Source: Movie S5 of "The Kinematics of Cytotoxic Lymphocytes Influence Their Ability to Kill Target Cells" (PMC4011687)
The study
The authors add CD8+ T cells to primary mouse keratinocytes (skin cells) in culture and use long time-lapse microscopy and software tracking to follow T cell movement, contacts with targets and cell death.

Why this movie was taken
It is part of a comparison of co-cultures with and without the antigen peptide SIINFEKL loaded on the keratinocytes. T cells are from EGFP+ OT-1 mice, whose T cell receptor recognises this peptide. The caption mentions both conditions, so it is unsure whether the keratinocytes in this single panel carry peptide. Green is EGFP in T cells (about 7 µm); red is SR-FLIVO, a dye in the medium that fluoresces on caspase-3 activation (apoptosis). Keratinocytes are unlabelled, seen in brightfield; a few contaminating fibroblasts may be present. Printed clock 0:00:00 to 30:01:26 (h:min:s), 108 frames, so about 17 min apart. Scale bar 50 µm.

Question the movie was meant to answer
How do the T cells move among and contact the keratinocytes over 30 h, and does either cell type show signs of apoptosis, and when?

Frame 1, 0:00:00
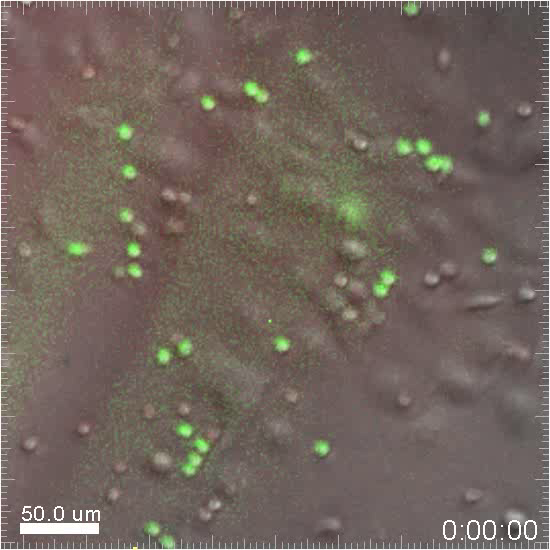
Two cell types share this dish: a bed of adherent keratinocytes and the small OT-1 CD8+ T cells added on top. An OT-1 T cell crawls over potential targets and samples their surface MHC class I. In other work, its receptor binding SIINFEKL on H-2Kb slows or stops the cell, builds a synapse and directs perforin and granzymes into the target, which activates caspase-3. Without peptide, the T cell should mostly keep scanning. The experiment asks which behaviour follows here, with SR-FLIVO reporting caspase activity in either cell type; whether these keratinocytes carry peptide is uncertain.

At the start, the T cells look freshly settled and not yet migrating. Nearly all of the roughly 25 to 30 EGFP+ cells are round, single or in twos to fours, without the leading edge and trailing uropod of a crawling lymphocyte. The keratinocytes form a flat, low-contrast layer whose borders are hard to trace, so T cells lie over them but true contacts cannot be judged. Scattered round, EGFP-negative cells are probably unlabelled lymphocytes or loose or dying keratinocytes. No cell shows distinct SR-FLIVO signal; the diffuse haze in both channels is probably free dye and autofluorescence, so I see no clear apoptosis yet.

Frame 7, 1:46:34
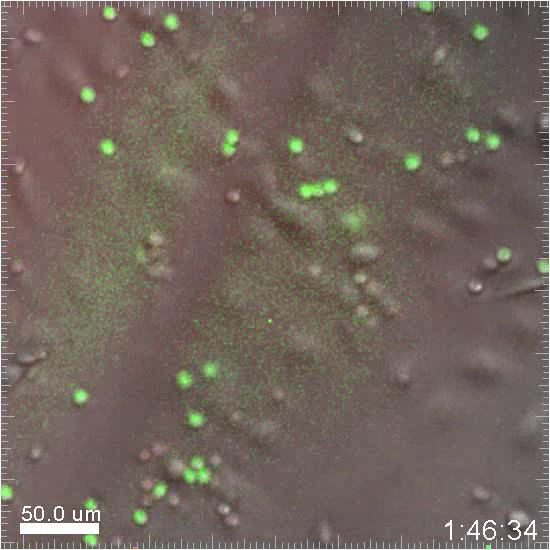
The OT-1 T cells are now moving over the culture and gathering beside two possible targets. A file of T cells travelled together, at about 3 µm/min, to a rounded EGFP-negative cell about 13 µm wide and crowded there by 46 min. Most then dispersed, leaving three or four against it. That cell stayed almost in place, so stage drift cannot explain the movement. The shared heading and round shapes suggest rolling or fluid drift, though amoeboid steps could be missed between frames. By 1:16 three other T cells stand in a row along the upper side of an elongated adherent keratinocyte near the centre, and they hold there to 1:46.

Holding beside a large cell may reflect LFA-1/ICAM-1 adhesion or antigen engagement; neither is established, and the keratinocyte's thin margin is not resolved, so contact is probable rather than seen. No EGFP+ cell shows convincing SR-FLIVO signal, and the faint tint on some small unlabelled cells is too close to background to call caspase activation. The EGFP-channel haze forms bounded patches, so keratinocyte autofluorescence or out-of-focus EGFP now seems likelier than free dye.

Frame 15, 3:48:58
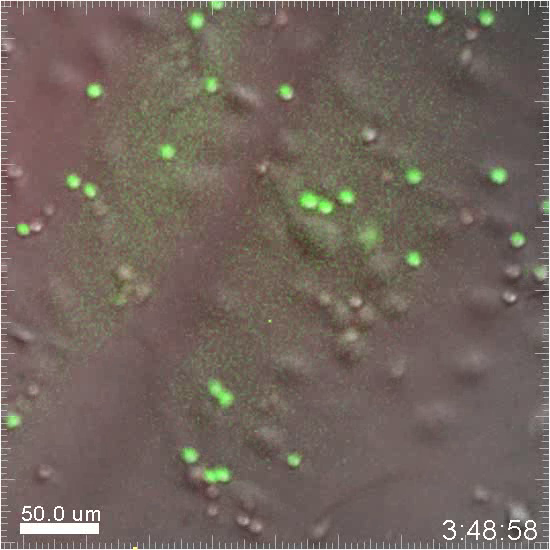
The OT-1 T cells now split between individuals that scan and groups that hold. Three T cells stay along the upper side of the elongated keratinocyte for over two hours, from 1:16 to 3:48. A lone T cell joins them by about 2:47 and one has now edged away. Such a long stay could be adhesion or receptor engagement, but no synapse can be resolved. At the lower clump, T cells keep touching the rounded EGFP-negative cell while one leaves.

East of the centre, two T cells touched for roughly one frame. One then travelled about 40 µm in 14 min (near 3 µm/min), slowed and stayed almost still for the last 45 min, while its former partner hardly moved. These independent headings and stops make active crawling likelier than the rolling or fluid drift I favoured earlier, although the cells still look round. The lower clump also shifts together with nearby unlabelled cells, so a moving adherent layer probably carries some attached T cells. Neither cell type shows convincing SR-FLIVO signal, so there is no evidence of killing yet.

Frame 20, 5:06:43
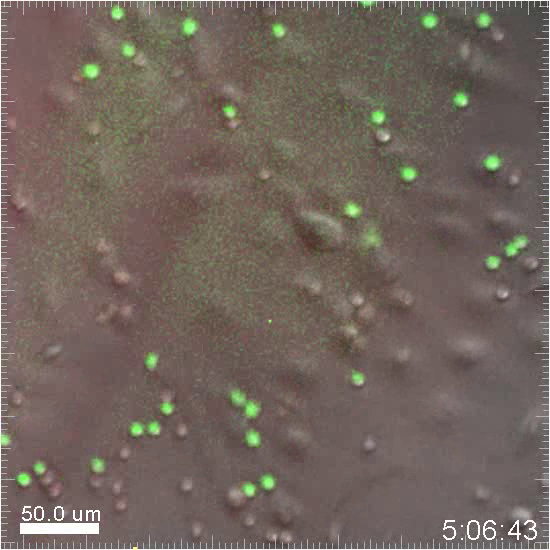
The longest T cell gathering so far ends, and the keratinocyte beneath it changes shape. Three or four OT-1 T cells had lined its upper side since 1:16, about three hours; after 4:19 all but one leave. By 4:50-5:06 the cell has drawn in from a long, low-contrast body to a compact, sharply edged spindle, and one T cell remains near its end. Loss of spreading after T cell contact could be early injury, but ordinary retraction fits too, and the cell shows no SR-FLIVO signal.

Elsewhere contacts break sooner. Two of the departing T cells covered roughly 25-35 µm to a small round unlabelled cell and flanked it at 4:50; one remains beside it while the other has gone, and that neighbour stays SR-FLIVO-negative. Other T cells are probably partly carried: from 4:19 a stream entered the lower left together with round EGFP-negative cells, and on the upper left a T-cell pair rose with an unlabelled companion, while attached cells barely shifted. This weakens my recent preference for crawling alone, although the central cells' separate paths still suit it. I see no convincing caspase activation in either cell type.

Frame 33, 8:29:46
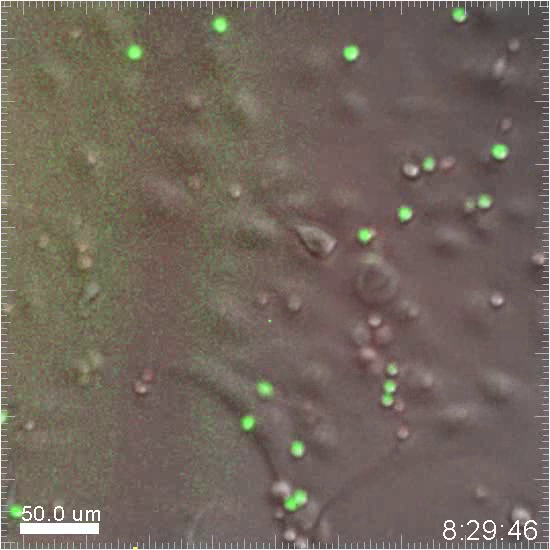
Some OT-1 T cells now hold position for hours while others keep changing partners. The T cell left near the drawn-in keratinocyte stays over three hours, shifting only about 18 µm. That keratinocyte narrows further into a teardrop, so the gap between them widens from roughly 6 to 10 µm or more: it is pulling back rather than being left. On the T cell's other side lies a blurred, dim EGFP+ body, probably an out-of-focus T cell, against a rounded body about 25 µm wide that becomes distinct. Retraction after contact could be injury, but detachment for other reasons fits.

At the lower edge, two T cells stay against the rounded cell first contacted before 2:00, and by 7:58 they sit side by side between it and a second adherent cell. They drift with these cells, so they are attached to them. At 8:29 another T cell settles on the dark lower edge of the contracting adherent cell.

By contrast, the eastern trio disperses, and three T cells line up below the central group of small unlabelled bodies. Some of that group has gained a faint SR-FLIVO-like tint. Several are T-cell-sized and lack EGFP, so dead T cells are possible; this group of authors scores dying cells under 10 µm as T cells (PMC5814191). The shifting background prevents a firm call.

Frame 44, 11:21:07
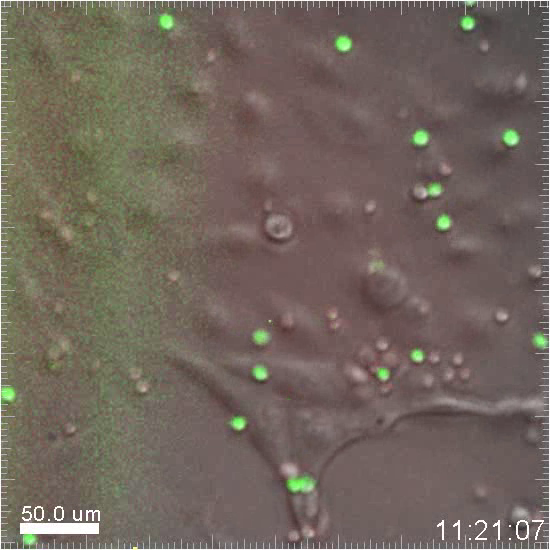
At least one OT-1 T cell probably dies in this interval. The one that had stayed beside the large EGFP-negative cell leaves between 10:03 and 10:19, covers about 40 µm, then dims sharply by 10:50. By 11:21 only two small bodies with faint SR-FLIVO-like specks remain there. This is the clearest hint of apoptosis so far, though the signal is weak and a focus change could contribute. One T cell in the central trio also dims near a growing set of small tinted bodies. Some unlabelled bodies may therefore be dead T cells, and I dismissed death too readily when EGFP+ cells thinned out. Cytokine withdrawal or activation-induced death could explain it.

The abandoned large cell rounds up without SR-FLIVO signal, so detachment or mitosis fits as well as injury. Below, concave edges sharpen around bare substrate, suggesting adherent cells pulling against anchors. The T-cell pair persists on one such stalk, and an eastern T cell keeps its unlabelled partner, but neither partnership shows target killing.

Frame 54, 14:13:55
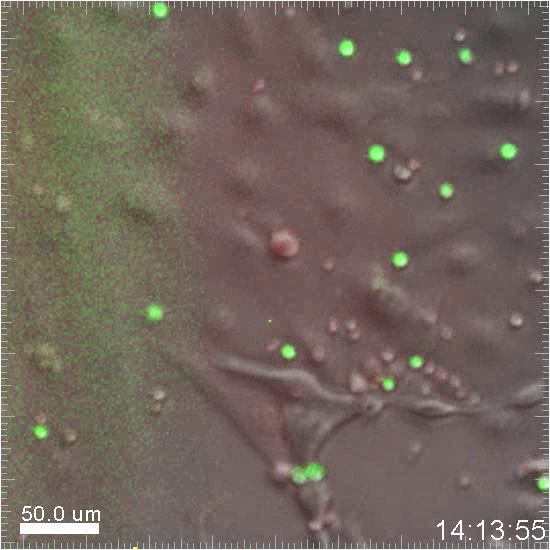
Caspase activation becomes clear in two adherent-type cells, and both have had long T cell company. The rounded EGFP-negative cell near the centre, about 17 µm wide, is SR-FLIVO-negative at 11:52 but strongly positive by 12:08 and stays so. It can be followed back without a break: this is the keratinocyte that three or four OT-1 T cells lined from 1:16 to 4:19 and near which one stayed until about 10:03. It drew in, rounded, then activated caspase two hours after that T cell left. No T cell touches it at onset, so delayed killing is plausible, while loss of attachment or culture stress remains possible.

The contracting triangular cell gains signal more slowly, from about 11:37, and levels off by about 13:40 near the round cell's intensity. One T cell had held on its lower edge since 8:29, moving mostly 1-4 µm per frame; it leaves after 11:52, just after the signal starts, briefly meets the stalk pair and moves on. The pair itself touches this cell's tip. This order fits contact-dependent killing, though contraction could also trigger apoptosis.

The neighbouring 25 µm body elongates without SR-FLIVO signal. Elsewhere T cells keep scanning: the eastern cell leaves its unlabelled partner by 12:38, and that partner stays largely SR-FLIVO-negative.

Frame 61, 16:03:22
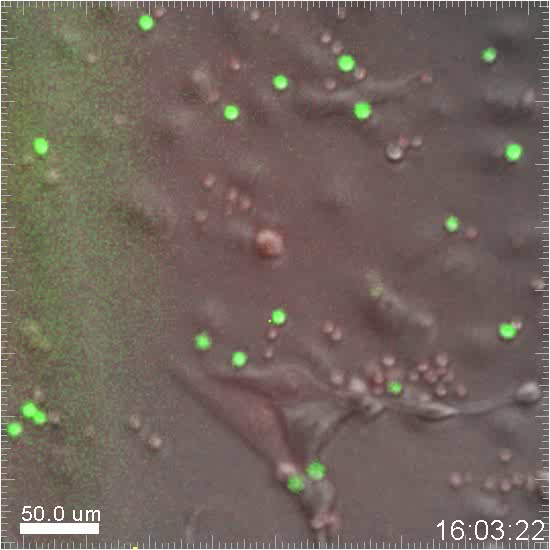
The round keratinocyte that activated caspase around 12:08 stays SR-FLIVO-positive and by 16:03 looks slightly irregular, which fits blebbing late in apoptosis. The triangular adherent cell also keeps its signal. No OT-1 T cell touches the round cell in these frames. The small tinted bodies now beside it are not its fragments: they come from about 80 µm away, covering roughly 40 µm in one 15-min step and then slowing. They are about as wide as T cells, SR-FLIVO-tinted and without EGFP, so they are most likely dead T cells carried along. Such bodies have become commoner, from about 7 at 11:21 to about 19 now in the half of the field with least haze, although some may have drifted in.

The living T cells remain in scanning mode. One approaches a small unlabelled partner at 14:29 and leaves by 14:44, and the partner's main body stays SR-FLIVO-negative. Two T cells touch for about an hour, then part by 15:47. Two others converge from opposite sides above the contracting adherent cell, which favours crawling over uniform flow. The stalk pair persists but loosens, while the T cell left among the small bodies dims, perhaps through focus or early death.

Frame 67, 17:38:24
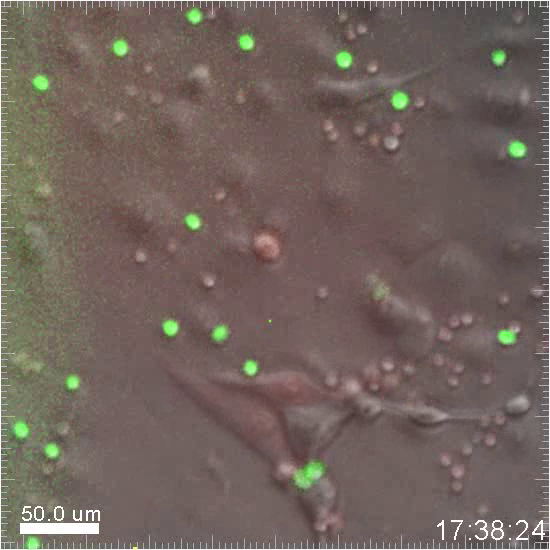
OT-1 T cells are dying while caspase activation spreads to another adherent cell. The T cell east of the centre travels toward the upper unlabelled cluster and its EGFP fades stepwise over about an hour; by 17:38 only small, tinted bodies remain there. The T cell among the lower small bodies fades out between about 16:19 and 17:06. Loss of EGFP in stages, ending in a tinted T-cell-sized body, fits death better than defocus, and explains the growing number of such bodies.

The contracting layer's upper arm, a cell with its own nucleus, has no SR-FLIVO signal at 16:03, gains it by 16:19 and reaches the round keratinocyte's intensity by 16:50, strongest over the nucleus. One T cell or another has hovered just above this arm since about 12:23, and from 16:19 one pauses within about 5 µm of it, touching it near 17:38. This could be killing after contact, or apoptosis under contraction.

The lower-left trio separates. Another T cell climbs roughly 40 µm per frame (near 2.7 µm/min) behind small unlabelled cells on a similar route, then stops beside another T cell at 17:22, so shared transport is possible. A neighbour curves away independently, which favours crawling. The stalk pair pulls back together, and the round caspase-positive cell persists without T-cell contact.

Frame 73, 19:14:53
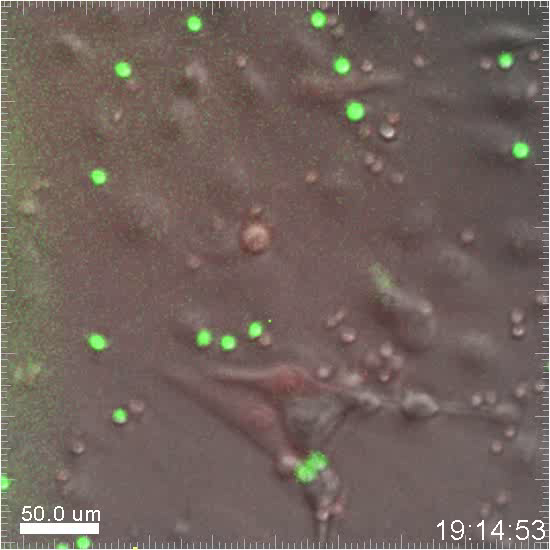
The spindle-shaped keratinocyte near the top probably activates caspase with OT-1 T cells against it. One T cell has crept along its underside since about 16:03, here at only 0.3-0.4 µm/min, while another holds close above. The spindle cell is SR-FLIVO-negative through 18:27, gains signal from 18:43 and carries it along its body by 19:14, as the lower T cell moves off. Contact of nearly three hours before onset fits slow killing, but the signal is weaker than in the round cell.

Other T cells alternate long pauses with rapid relocation. Two of the three above the contracting adherent cell repeatedly close and part. By 18:59 a third joins them, probably the cell that had paused for over an hour about 45 µm from the round caspase-positive cell. At upper left, another holds still until 18:43, then covers about 60 µm in 16 min (near 4 µm/min). Such unsynchronised starts favour active motility over bulk flow, though loose cells can be moved by fluid between frames. One T cell leaves the right edge; another vanishes near the top, more likely by exit than death.

The stalk pair stays together on its SR-FLIVO-negative cell, and the round positive cell persists. A bulge on the horizontal strand rounds up in the last step, probably as retracting cytoplasm collects there.

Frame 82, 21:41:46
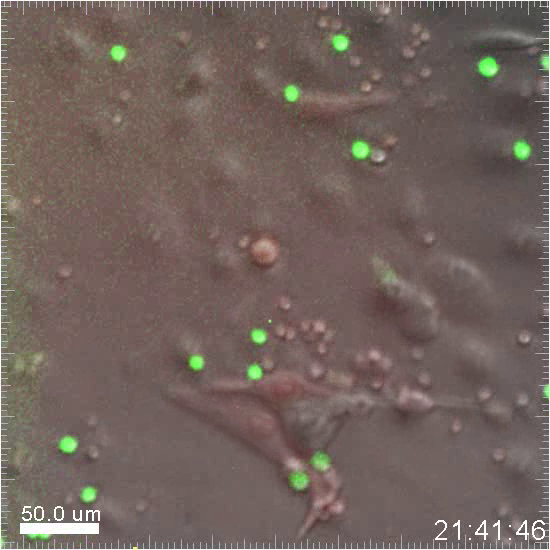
The clearest contact-linked death occurs on the stalk. Two OT-1 T cells have sat against this adherent cell since about 8:00, roughly 13 h. Its grey, ringed body is SR-FLIVO-negative at 21:08, positive by 21:25 and brighter by 21:41, as it collapses into a knotted shape and its anchor swings sideways. The T cells still touch each other when the signal appears and are parted in the last step by the collapse. Sustained contact before an abrupt caspase signal and shrinkage is what slow killing should look like, although loss of anchorage could contribute.

Other partnerships show no such change. The T cell that had crept beneath the spindle-shaped cell meets a small bright unlabelled cell by 20:03 and stays with it through 21:41, about 1.6 h, while the two shift together. The partner stays SR-FLIVO-negative, so adhesion or weak engagement fits; its size suggests another lymphocyte. Another T cell reaches the tip of the spindle cell, which keeps its SR-FLIVO signal.

Elsewhere, scanning continues: two T cells above the contracting adherent cell touch for about an hour, then part by 21:25, and a left-hand pair meets briefly at 20:03. The strand's bulge gains a faint tint. The round SR-FLIVO-positive cell becomes smoother, untouched by T cells. EGFP+ numbers hold roughly steady, giving no sign of continued net loss.

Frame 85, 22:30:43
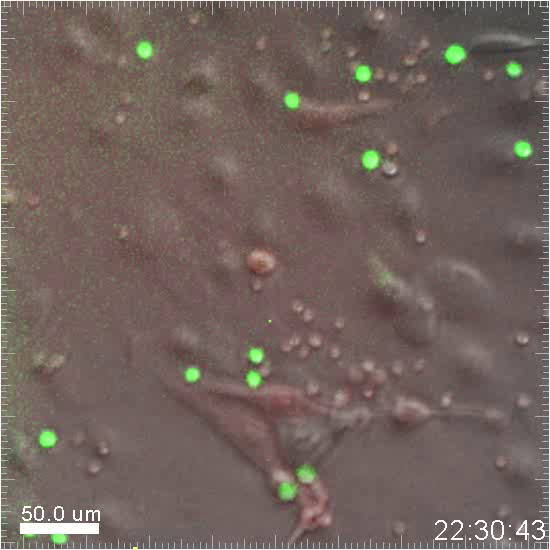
The stalk cell under the T-cell pair is dying. It keeps its strong SR-FLIVO signal and stays shrunken and knotted, and both OT-1 T cells remain against it and the neighbouring rounded tip. They follow the swinging anchor, so they did not go their own way after all and are probably tethered. Staying on after caspase activation suggests that release from the target is slow.

The other long partnership shows no killing. The T cell beneath the spindle-shaped cell has stayed beside its small bright partner for nearly 2.5 h; both shift together, and the partner remains SR-FLIVO-negative, so adhesion or weak engagement explains it. Another T cell keeps to the tip of the spindle cell, which is already SR-FLIVO-positive.

Other T cells still move in unsynchronised bouts: the upper-left cell covers about 14 µm in one step between pauses, while a lower-left cell reverses course, favouring crawling. The round SR-FLIVO-positive cell turns oval with a dark central spot in the last step, perhaps late apoptotic collapse or simply rolling; no T cell touches it. Nearby small bodies spread apart, which suits loose individual cells, probably dead T cells, better than adherent fragments.

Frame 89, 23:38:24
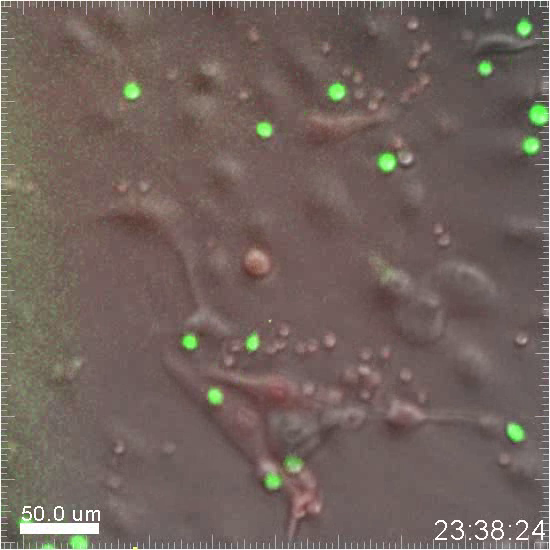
The adherent layer is probably still contracting: left of the round caspase-positive cell, a concave edge and a thin strand appear faintly by 23:05 and sharpen by 23:38, linking the layer to an anchor above the older contracting cell. Actomyosin tension peeling cells off the substrate would explain this, and no T cell lay along the strand as it formed. Strands alone need not mean attack: keratinocytes cultured without T cells in the same study also pull into strands.

OT-1 T cells mostly keep scanning. The one at the spindle cell's tip leaves in the last step, about 27 µm in 17 min, after some two hours; the spindle was SR-FLIVO-positive before it arrived, so this visit cannot explain the signal. An upper-right T cell covers about 37 µm in one step, then stops near another, and the pair above the contracting cell separates. The T cell with the small bright partner persists, now over 3.5 h, and the partner stays SR-FLIVO-negative. The stalk pair still holds on to its SR-FLIVO-positive cell.

The round caspase-positive cell is smooth again, so its oval shape was probably rolling, not collapse.

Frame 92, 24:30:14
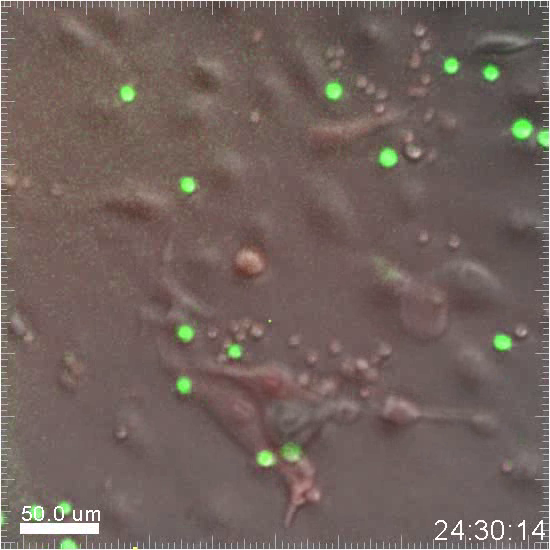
The T cell's partnership with the small bright cell loosens without a kill. By 23:55 the OT-1 T cell has moved about 30 µm from its partner to the underside of the spindle-shaped cell. It then creeps back in steps, but a small gap remains at 24:30, and the partner is still SR-FLIVO-negative. This ends nearly four hours of contact and argues against a stable lytic synapse there.

Other T cells scan independently. The one that left the spindle's tip covers about 65 µm in three bouts. The one at the strand's far end backs off, then reverses about 70 µm to a small unlabelled body, and an upper-right cell skirts its neighbour. These opposing paths suit crawling.

The roughly 25 µm body beside the dim EGFP+ streak changes abruptly: its SR-FLIVO-like signal rises in one step at 23:55 and stays up. It reaches about two-thirds of the signal the round keratinocyte showed at onset, so caspase activation is likely. The streak could be an attached or buried T cell, but focus hides their contact. The strand that looked taut at 23:38 now curves and blurs, so its anchorage has probably slipped; the foot of the SR-FLIVO-positive stalk cell also retracts, carrying its T-cell pair.

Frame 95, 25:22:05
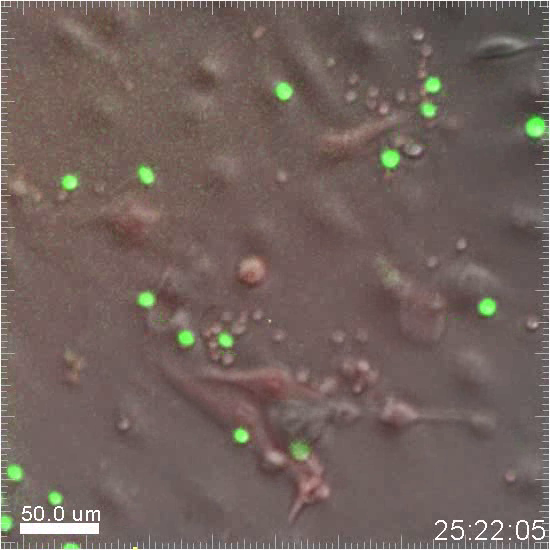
An adherent cell on the left probably detaches, and caspase activation may have begun in it. The curved strand below that cell thins by 25:04 and is gone by 25:22, while its drawn-out body gathers into a compact mass with increasing SR-FLIVO-like tint. Lost anchorage, under continuing contraction, can trigger apoptosis, but piling up of autofluorescent cytoplasm could also deepen the tint. An OT-1 T cell passes within roughly 12 µm without visible contact, so T-cell killing is not shown.

I wrote off the long partnership too early: that T cell touches its small bright partner again at 24:47, moves around it and stays close, and the partner remains SR-FLIVO-negative. The stalk pair splits at 24:47, when one T cell moves about 18 µm away, exposing a rounded SR-FLIVO-negative bulge, so its tether was reversible.

Scanning continues: the upper-left T cell covers about 85 µm with sharp turns, and two upper-right T cells draw together among unlabelled cells.

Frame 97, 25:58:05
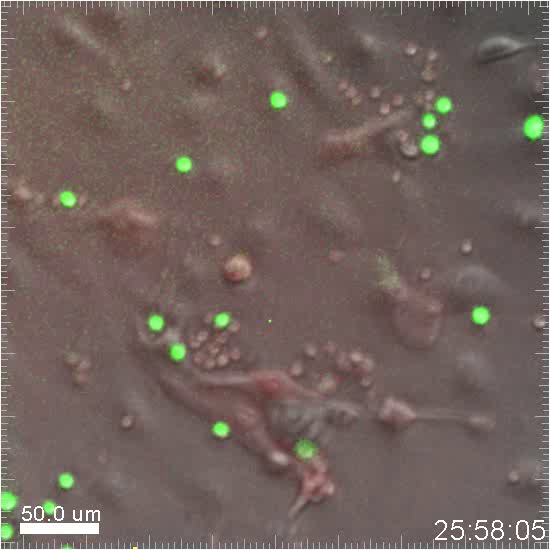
The OT-1 T cell with the small bright partner is still circling rather than arresting. It moves about 20 µm onto the upper arm of the spindle-shaped cell by 25:40, then about 30 µm to the partner's other side, ending nearly against it beneath two other T cells. Meanwhile the partner barely moves and stays SR-FLIVO-negative, so repeated weak adhesion or scanning fits better than a lytic synapse.

Other T cells take separate paths: one travels along the contracting adherent cell's lower edge, two draw closer around pale EGFP-negative bodies, and another moves to the rim of small tinted bodies that gather more tightly. These T-cell-sized bodies are probably dead T cells, clustered or carried together.

The left-hand cell spreads out again and its tint eases from the peak at 25:04, so gathered cytoplasm probably deepened that peak. It still stays above its level at 24:30, so early caspase activation remains possible. The 25 µm body keeps its raised SR-FLIVO signal as it becomes smoother and more oval. No new killing is visible.

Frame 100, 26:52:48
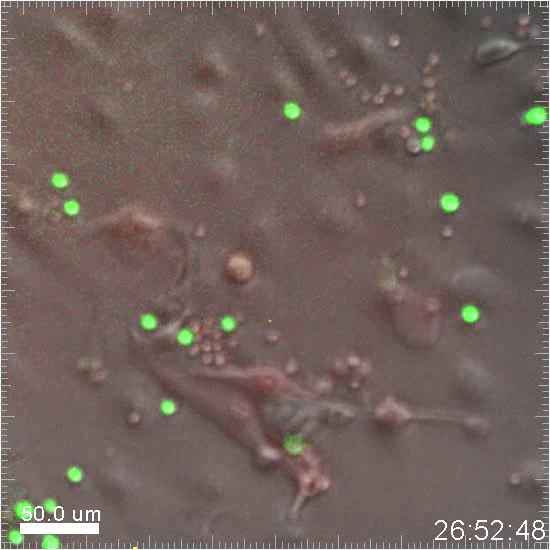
The OT-1 T cells keep changing partners rather than arresting. The T cell that had circled the small bright partner leaves in the first step, about 28 µm in 19 min, then mostly pauses. Two other T cells meet where it left, touch briefly at 26:16, and by 26:52 one rests against the same partner, which remains SR-FLIVO-negative. Successive visits without arrest suit scanning or weak adhesion. On the left, a T cell travels about 85 µm, slows near another and stays close without settling, while the one along the contracting adherent cell reverses, covers about 30 µm, then pauses. EGFP+ numbers stay near 18.

The exception is the T cell still on the SR-FLIVO-positive stalk cell: it stays put, loses about a quarter of its EGFP signal and turns grainy. It may be dying beside its target, though defocus could contribute and it shows no clear SR-FLIVO signal itself.

A curved edge reappears right of the left-hand adherent cell and is distinct by 26:52, so I was probably too quick to infer detachment at 25:22; blurring or slack followed by renewed tension fits better. The round SR-FLIVO-positive cell persists without T-cell contact.

